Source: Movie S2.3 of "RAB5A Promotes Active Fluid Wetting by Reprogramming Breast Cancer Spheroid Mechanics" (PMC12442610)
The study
The authors place spheroids (3D cell aggregates) of MCF10.DCIS.com human breast carcinoma cells on coated surfaces and film them, in what they call a wetting assay. They compare spheroids carrying an empty vector (EV, control) with spheroids made to express the endosomal protein RAB5A by doxycycline, and ask what RAB5A does to the mechanics and adhesion of the cell group.

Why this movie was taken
It is one of a set testing different matrix coatings (fibronectin, collagen-I, laminin). Here the glass is coated with laminin from Engelbreth-Holm-Swarm mouse matrix. Left half: EV; right half: RAB5A, each labelled at the top. The images are transmitted light (called brightfield by the authors), with no fluorescent marker. Spheroids were usually made from about 250 cells and left at least 30 min on the surface before imaging. The printed clock runs from 0 to 1200 min over 121 frames, about 10 min per frame. Scale bar 100 µm.

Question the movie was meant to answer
How do EV and RAB5A spheroids behave on a laminin-coated surface over time, and do the two differ?

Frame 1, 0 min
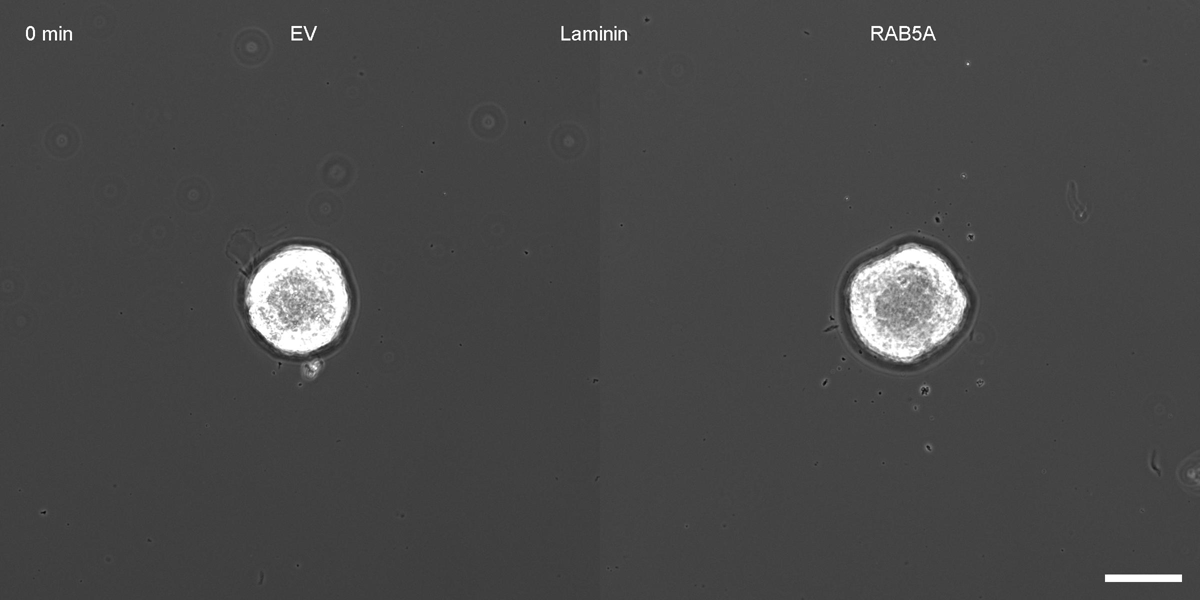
Each spheroid is a cohesive clump of DCIS carcinoma cells, held together by cadherin junctions and kept round by actomyosin tension in the outer cells. On an adhesive surface, that cohesion competes with integrin binding to matrix. If adhesion and protrusion win, basal cells crawl outward and the aggregate "wets" the surface as a spreading sheet; if cohesion and contractility win, it stays a bead. On laminin, the likely receptors are α6β4, α3β1 and α6β1, which mammary epithelial cells normally use to hold their basement membrane. RAB5A drives early endosome formation and so affects the trafficking of integrins, cadherins and growth factor receptors. In other work, raising it made motionless, jammed epithelial sheets flow again [PMC11908352]. The experiment asks whether it also shifts this balance on laminin.

At time zero neither spheroid has wetted the surface, but the EV one has already put out a protrusion. A very thin, clear-edged fan about 40 µm across leaves its rim on a narrow stalk, as expected of a lamellipodium from one basal cell. The RAB5A spheroid shows none. Both bodies are compact, sharp-edged and thick enough to refract strongly. The EV spheroid is nearly circular, about 140 µm across; the RAB5A one is slightly larger, roughly 155 µm, and bluntly angular, perhaps from uneven compaction. Because of this size difference, later spreading should be judged relative to each starting area.

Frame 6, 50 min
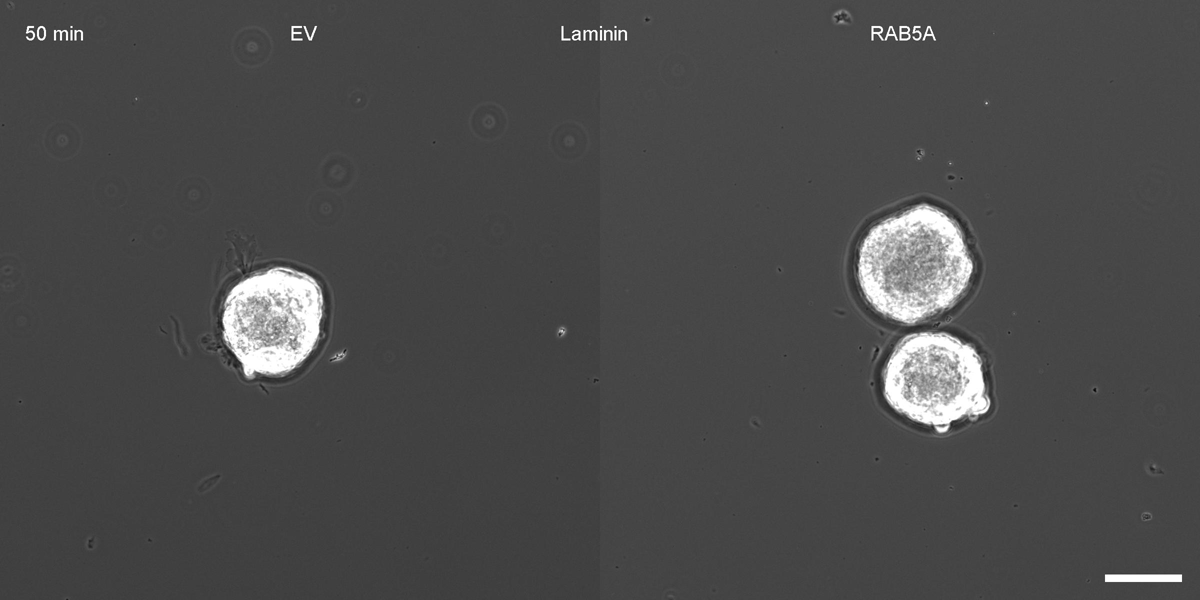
The EV spheroid is making its first adhesions to laminin, although neither spheroid has begun to wet it. The fan at the EV rim keeps its place on the glass and frays into lobes while the body moves away, so it is probably attached but too weak to hold the aggregate. By 40-50 min a second small fan, with dark ruffles, pushes out on the side the body is moving toward. The RAB5A spheroid shows no protrusion. Both stay thick and refractile, so cohesion and cortical tension still dominate. Each moves roughly 40-50 µm as an intact body: the EV spheroid slows toward the end as its second fan appears, while the RAB5A one moves steadily without obvious rotation, which without protrusions is more likely passive drift than crawling. The RAB5A spheroid carries its angular outline along, which argues for uneven compaction over local attachment as its cause. The EV spheroid gains a small rounded bulge, probably a loosely held or blebbing surface cell.

A second, smaller spheroid, about 130 µm wide with rounded cells or blebs at its rim, enters the RAB5A field. Between 40 and 50 min it travels over 400 µm, far too fast for cell migration, so it was floating or rolling. It now lies against the first; cadherin-mediated fusion is possible but not yet visible, and joining would complicate comparison with the single EV spheroid.

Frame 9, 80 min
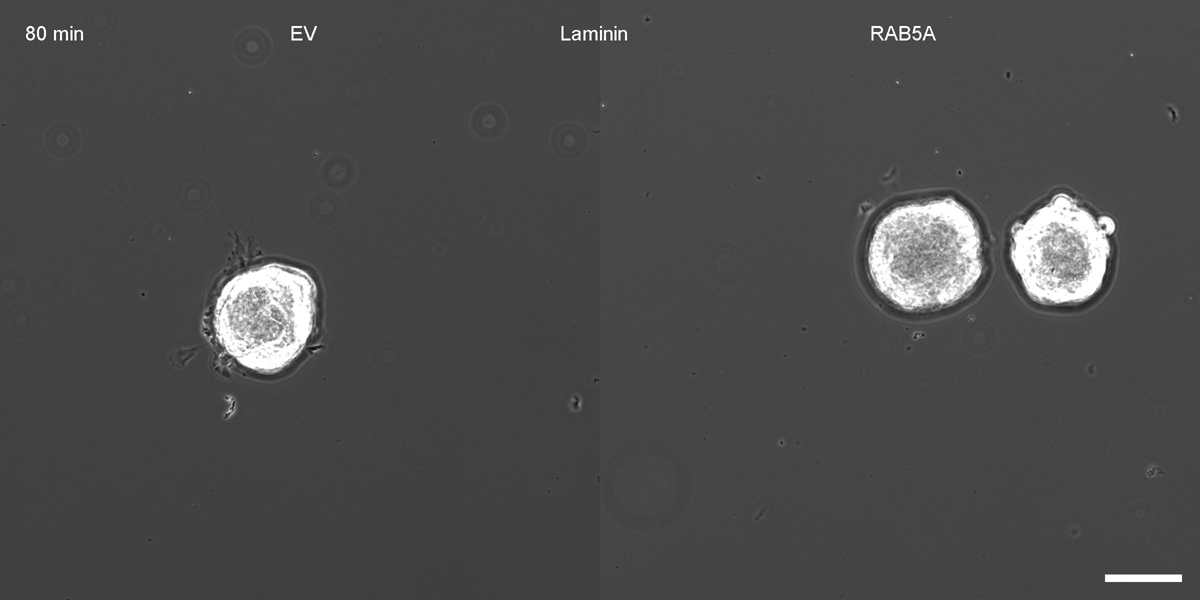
EV rim cells are gripping the laminin at several points. The first fan splits into narrow lobes, the second draws out on a thin stalk, a ribbed fan spreads beside it, a dark ruffle forms along the same side of the rim, and a short process appears on the opposite side. Their clear leading edges, radial ribs and stalks rooted in the spheroid identify them as lamellipodia rather than debris. The body shifts by only about 11 µm, as expected if these contacts slow it. The small bulge is gone and a curved crease now crosses the surface, so outer cells may be rearranging, but the body remains thick and unspread.

The main RAB5A spheroid also slows, from about 10 to 5-8 µm per 10 min, while its neighbour keeps moving; its rim stays smooth without clear protrusions, so anchorage is not shown. The neighbour travels roughly 300, 65 and 225 µm in successive 10-min steps, turning and keeping its blebs or loose cells. It is therefore unattached, and the clear gap by 80 min shows that the earlier touching did not establish a lasting cadherin-mediated junction. Neither condition has wetted the surface.

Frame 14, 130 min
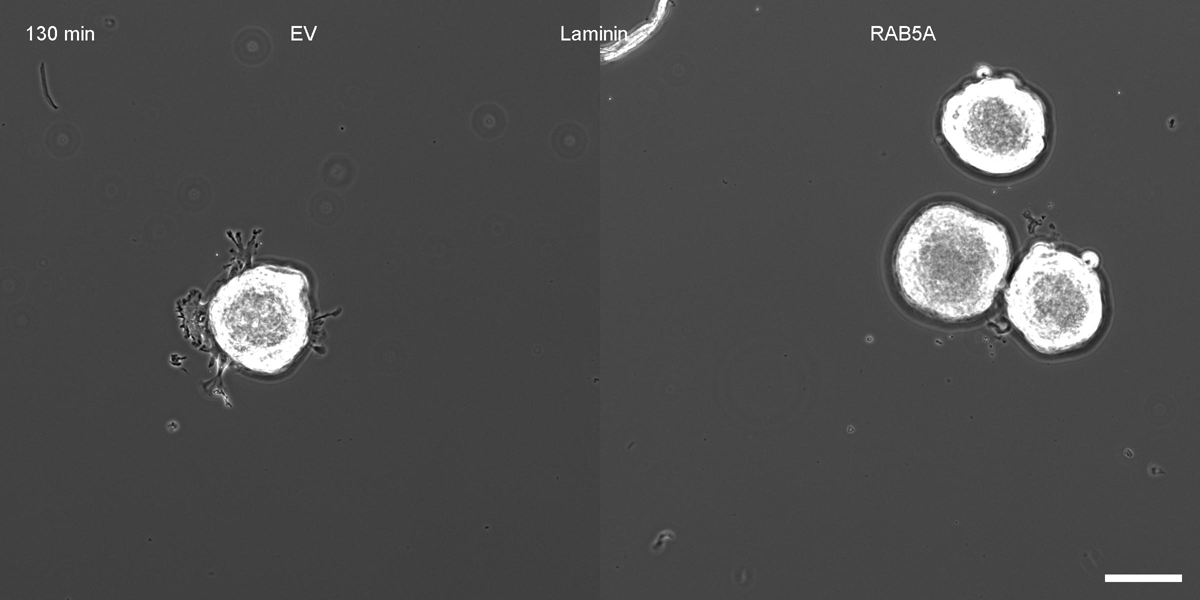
The first EV cell has spread on the laminin, while the RAB5A aggregates are still unattached beads. The ruffle on the EV rim widens steadily into a flat, jagged-edged cell whose nucleus becomes visible beside the core at 130 min. Next to it, the ribbed fan lengthens outward and some drifting debris sticks to its front. The stalked fan fails: it crumples by 120 min and by 130 min is a small body cut off from the rim. No nucleus is seen in it, so a shed cell fragment is as likely as a lost cell. The other processes lengthen and branch. The EV core barely moves, consistent with anchorage, and stays compact, so this is not yet a wetting sheet.

The two RAB5A spheroids may now be adhering to each other. They touch by 90 min and stay together through 130 min while the pair drifts and the smaller one swings around the contact. That outlasts their earlier collision, so new cadherin bonds are plausible, although the deep cleft shows no merging and simple contact could also explain it. The larger one's continued movement, about 35 µm since 80 min, argues against anchorage to laminin. A third spheroid arrives between 120 and 130 min, probably also floating.

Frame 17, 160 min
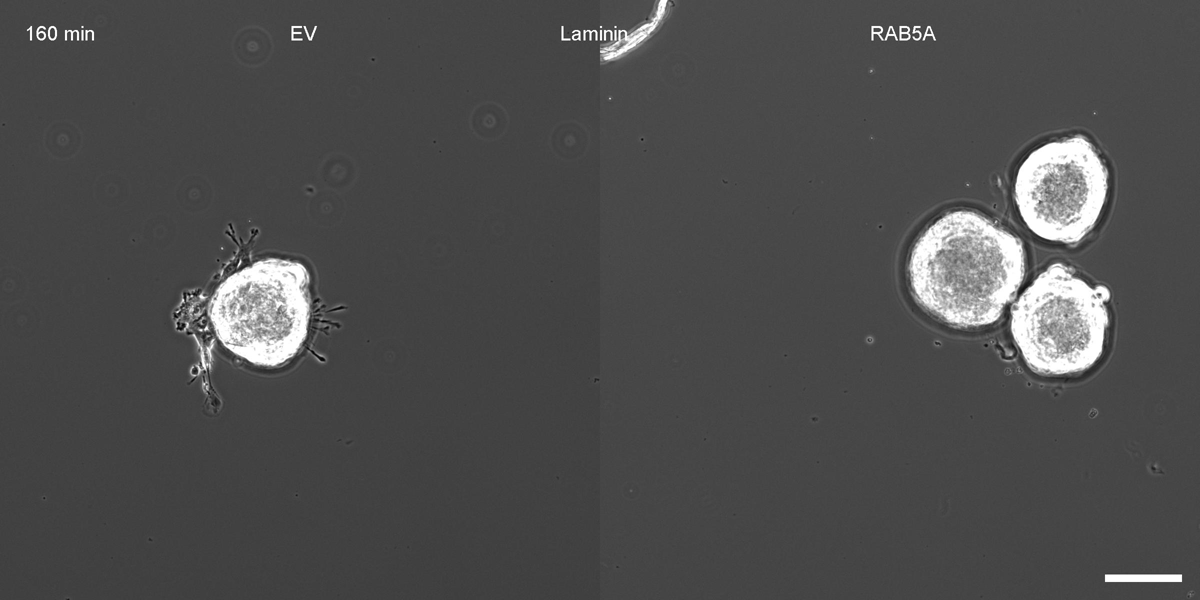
A few EV rim cells now lie flat on the laminin, though neither condition shows a continuous sheet. Beside the EV core two nuclei are visible in the flat, jagged patch by 160 min, and the neighbouring fan draws out into a long strand rooted in the spheroid, probably one or more cells crawling away. The small body that was cut off earlier rounds up and ends against this strand. Elsewhere on the rim the processes lengthen into thin rods with dark tips and a forked protrusion thickens at its base, as expected of adhering cell extensions. The core itself hardly moves, again consistent with anchorage, and a rounded shoulder on its surface becomes more distinct, perhaps from outer cells rearranging.

The paired RAB5A spheroids stay in contact while shifting only about 20-30 µm, which strengthens the case for new cadherin bonds. Their cleft remains sharp, however, so their tissues have not coalesced, and neither has a protrusion on the glass. The third spheroid travels over 100 µm, its attached bleb or loose cell swinging round and then out of view, and its outline changes from round to pointed-oval. This fits a loose, uneven aggregate tumbling rather than crawling. It ends close beside the largest one, without clear cell-cell contact.

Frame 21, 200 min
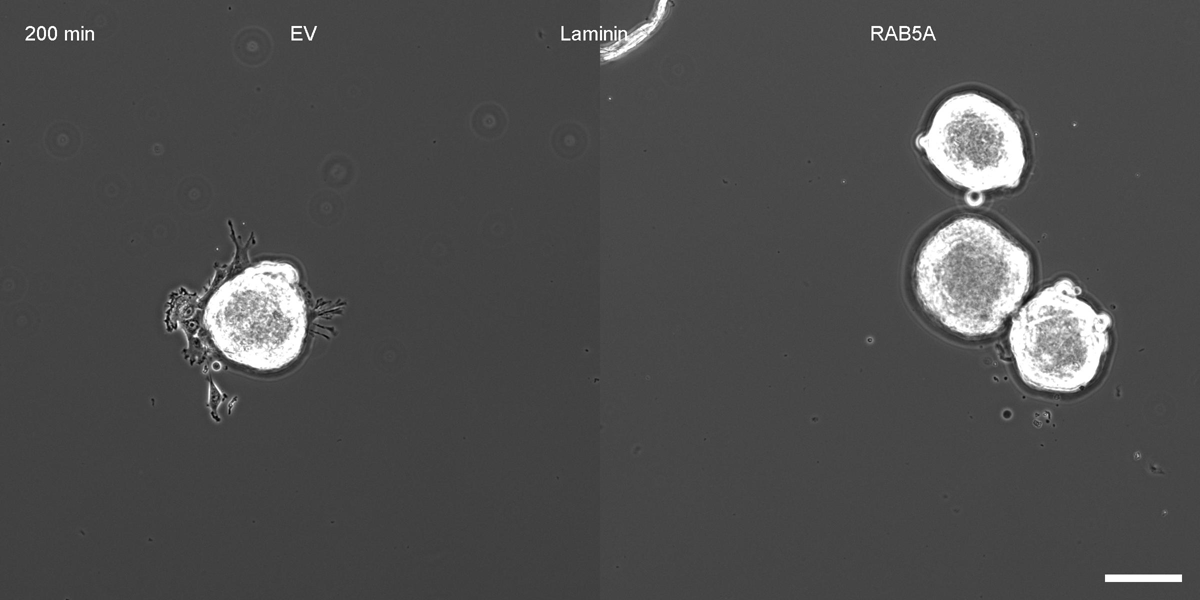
The EV spheroid releases its first cell onto the laminin. The long strand thickens into an elongated cell with its own nucleus, and by 200 min only a thin thread, at most, links it to the rim; its rear adhesions or junctions have probably given way as it crawled outward. Behind it, the jagged patch now holds several flat cells with visible nuclei, still joined to the core, and a forked process on another side thickens into cells. The core shifts by less than about 10 µm, consistent with basal anchorage, and stays thick: this is local outgrowth, not yet a continuous sheet.

The RAB5A spheroids show no outgrowth, but they do show the difference between lasting and passing contact. The original pair stays joined while the smaller one swings slightly around the contact, moving about 25-30 µm. More than 100 min of contact fits cadherin adhesion, yet the cleft stays sharp, so the tissues are not coalescing. The third spheroid turns beside the largest, then moves about 135 µm between 190 and 200 min while its rounded cell or bleb changes side. That is too fast for crawling, so it is still unattached, and its earlier proximity produced no durable junction.

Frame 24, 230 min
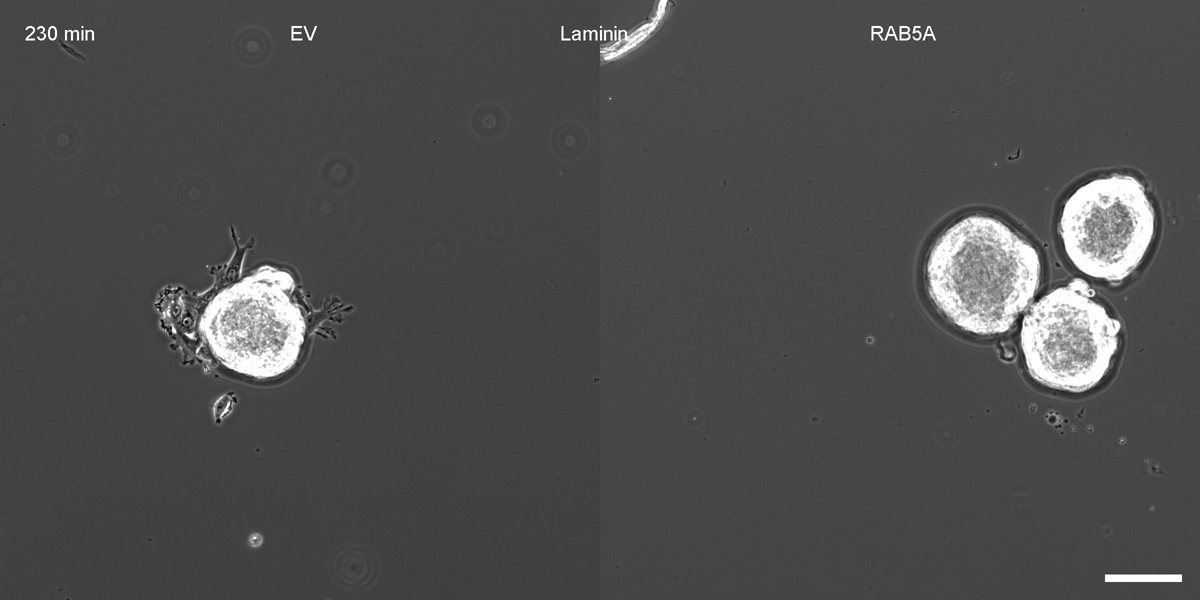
More EV cells are spreading from the spheroid onto the laminin. The patch on one side is a cluster of flat cells with distinct nuclei, the forked process beside it becomes a spread cell with a nucleus near its base, and on the opposite side the gaps between the rods fill with thin, continuous material, as expected when lamellipodia spread between anchored processes. The isolated cell changes from a branched triangle to a compact spindle with bright edges, retracting its processes as motile cells do when adhesions turn over. The core moves only about 10 µm, even when another spheroid appears close by at 220 min and is gone by 230 min, which supports anchorage. It remains thick, so individual cells are leaving rather than the whole tissue flowing.

The RAB5A pair stays joined, shifting only about 10-15 µm with its cleft intact; a small curled structure at the cleft could be a cell process or debris. The free spheroid, if it is the same one throughout, moves roughly 375, 300 and 120 µm in successive steps, so it is still drifting. No RAB5A spheroid clearly spreads.

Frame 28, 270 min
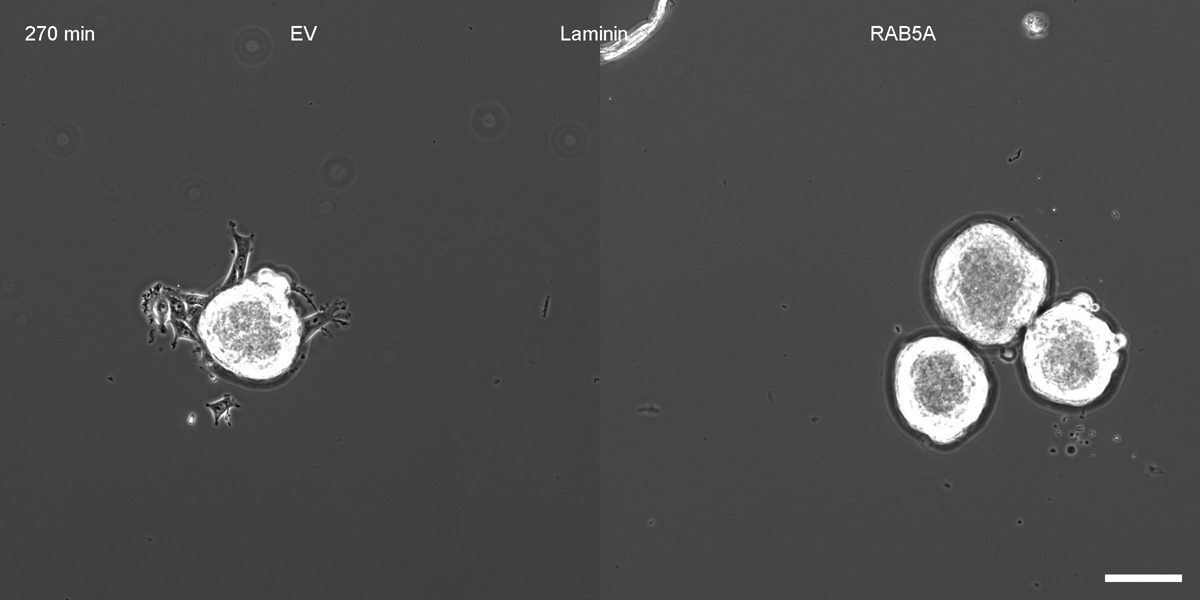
The EV spheroid's leading cells are pulling outward over the laminin. On the side of the main cluster, crawling cells with distinct bodies and jagged lamellipodia carry the outer edge about 20 µm further out. A neighbouring protrusion becomes a long, continuous cell reaching back to the spheroid. The isolated spindle re-spreads into a flat, many-pointed shape, as expected of a motile cell making new adhesions, probably integrin-based. The core stays thick and shifts only about 5 µm, so cohesion holds it while rim cells leave; this is still not a continuous wetting sheet.

The RAB5A spheroids show no spreading. The pair remains joined but shifts about 10-15 µm, while the curled structure near the cleft stays put, suggesting it rests on the glass rather than being a process of the pair, and that the pair is not firmly anchored. The third spheroid moves roughly 115-330 µm per step, still floating, and ends beside the largest one.

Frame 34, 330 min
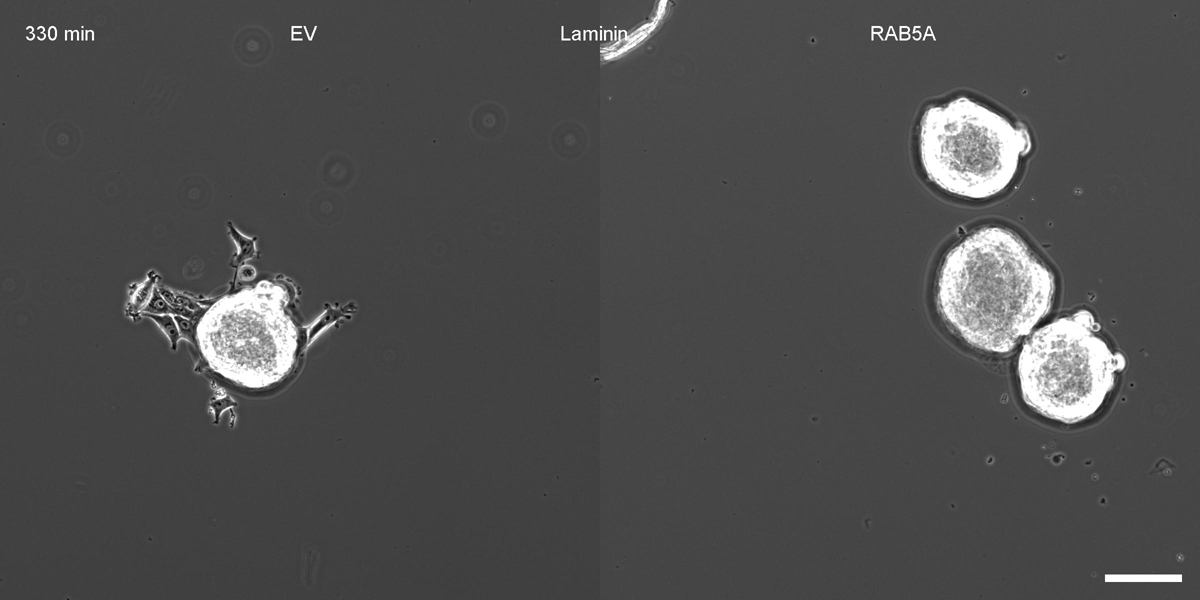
The EV rim cells are pulling further away from their spheroid, while the core stays a cohesive, thick bead. On the side of the leading cell cluster, the outer edge advances another 20-25 µm, and the cells behind it stay linked to the body as a narrow stream. Its front cell becomes compact and bright from about 280 min, keeping short spikes at its edge, then broadens again; it stays one cell, so retraction and re-spreading fit better than division. The long process shortens into a triangular cell tethered by a thin strand, as if its rear adhesions or junctions are giving way to actomyosin pulling. The core shifts about 10 µm toward the lower isolated cell, narrowing their gap, so its anchorage still yields.

The RAB5A pair remains joined with a sharp cleft and swings slightly. At 320-330 min a thin, faintly ribbed veil appears at the base of the larger spheroid beside the cleft, probably the first RAB5A lamellipodium on laminin. The curled structure there had gone by 290 min, as the third spheroid passed, so it was loose debris. That spheroid moves roughly 40-330 µm per step around the pair, still unattached.

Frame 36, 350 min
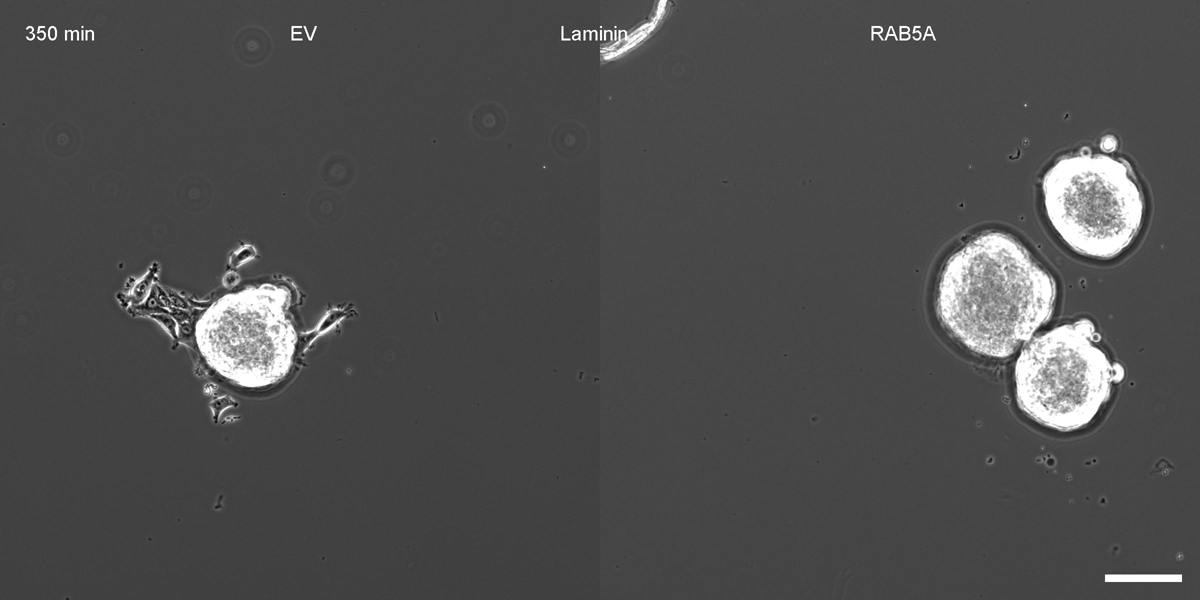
The EV escapees are remodelling their adhesions while the core stays a compact bead. The tethered triangular cell holds its spread shape until 340 min, then by 350 min pulls in its processes and becomes a short, bright body with no visible strand to the spheroid. Its rear link has probably given way and actomyosin tension has shortened it; early mitotic rounding or loss of adhesion is also possible. The leading cluster's outer tip advances only about 10 µm and stays linked to the core, so outgrowth remains patchy and slow.

The larger RAB5A spheroid hardly moves while its partner swings about 10 µm around their sharp cleft. The thin veil beside that cleft persists and gains radial ribs, as a lamellipodium on the glass would, and the pair's slow-down at the same time fits new basal anchorage. It is still a single small protrusion, with no cell leaving. The third spheroid travels about 240 µm, then 75 µm, and its rim features change as it turns, so it is still floating.

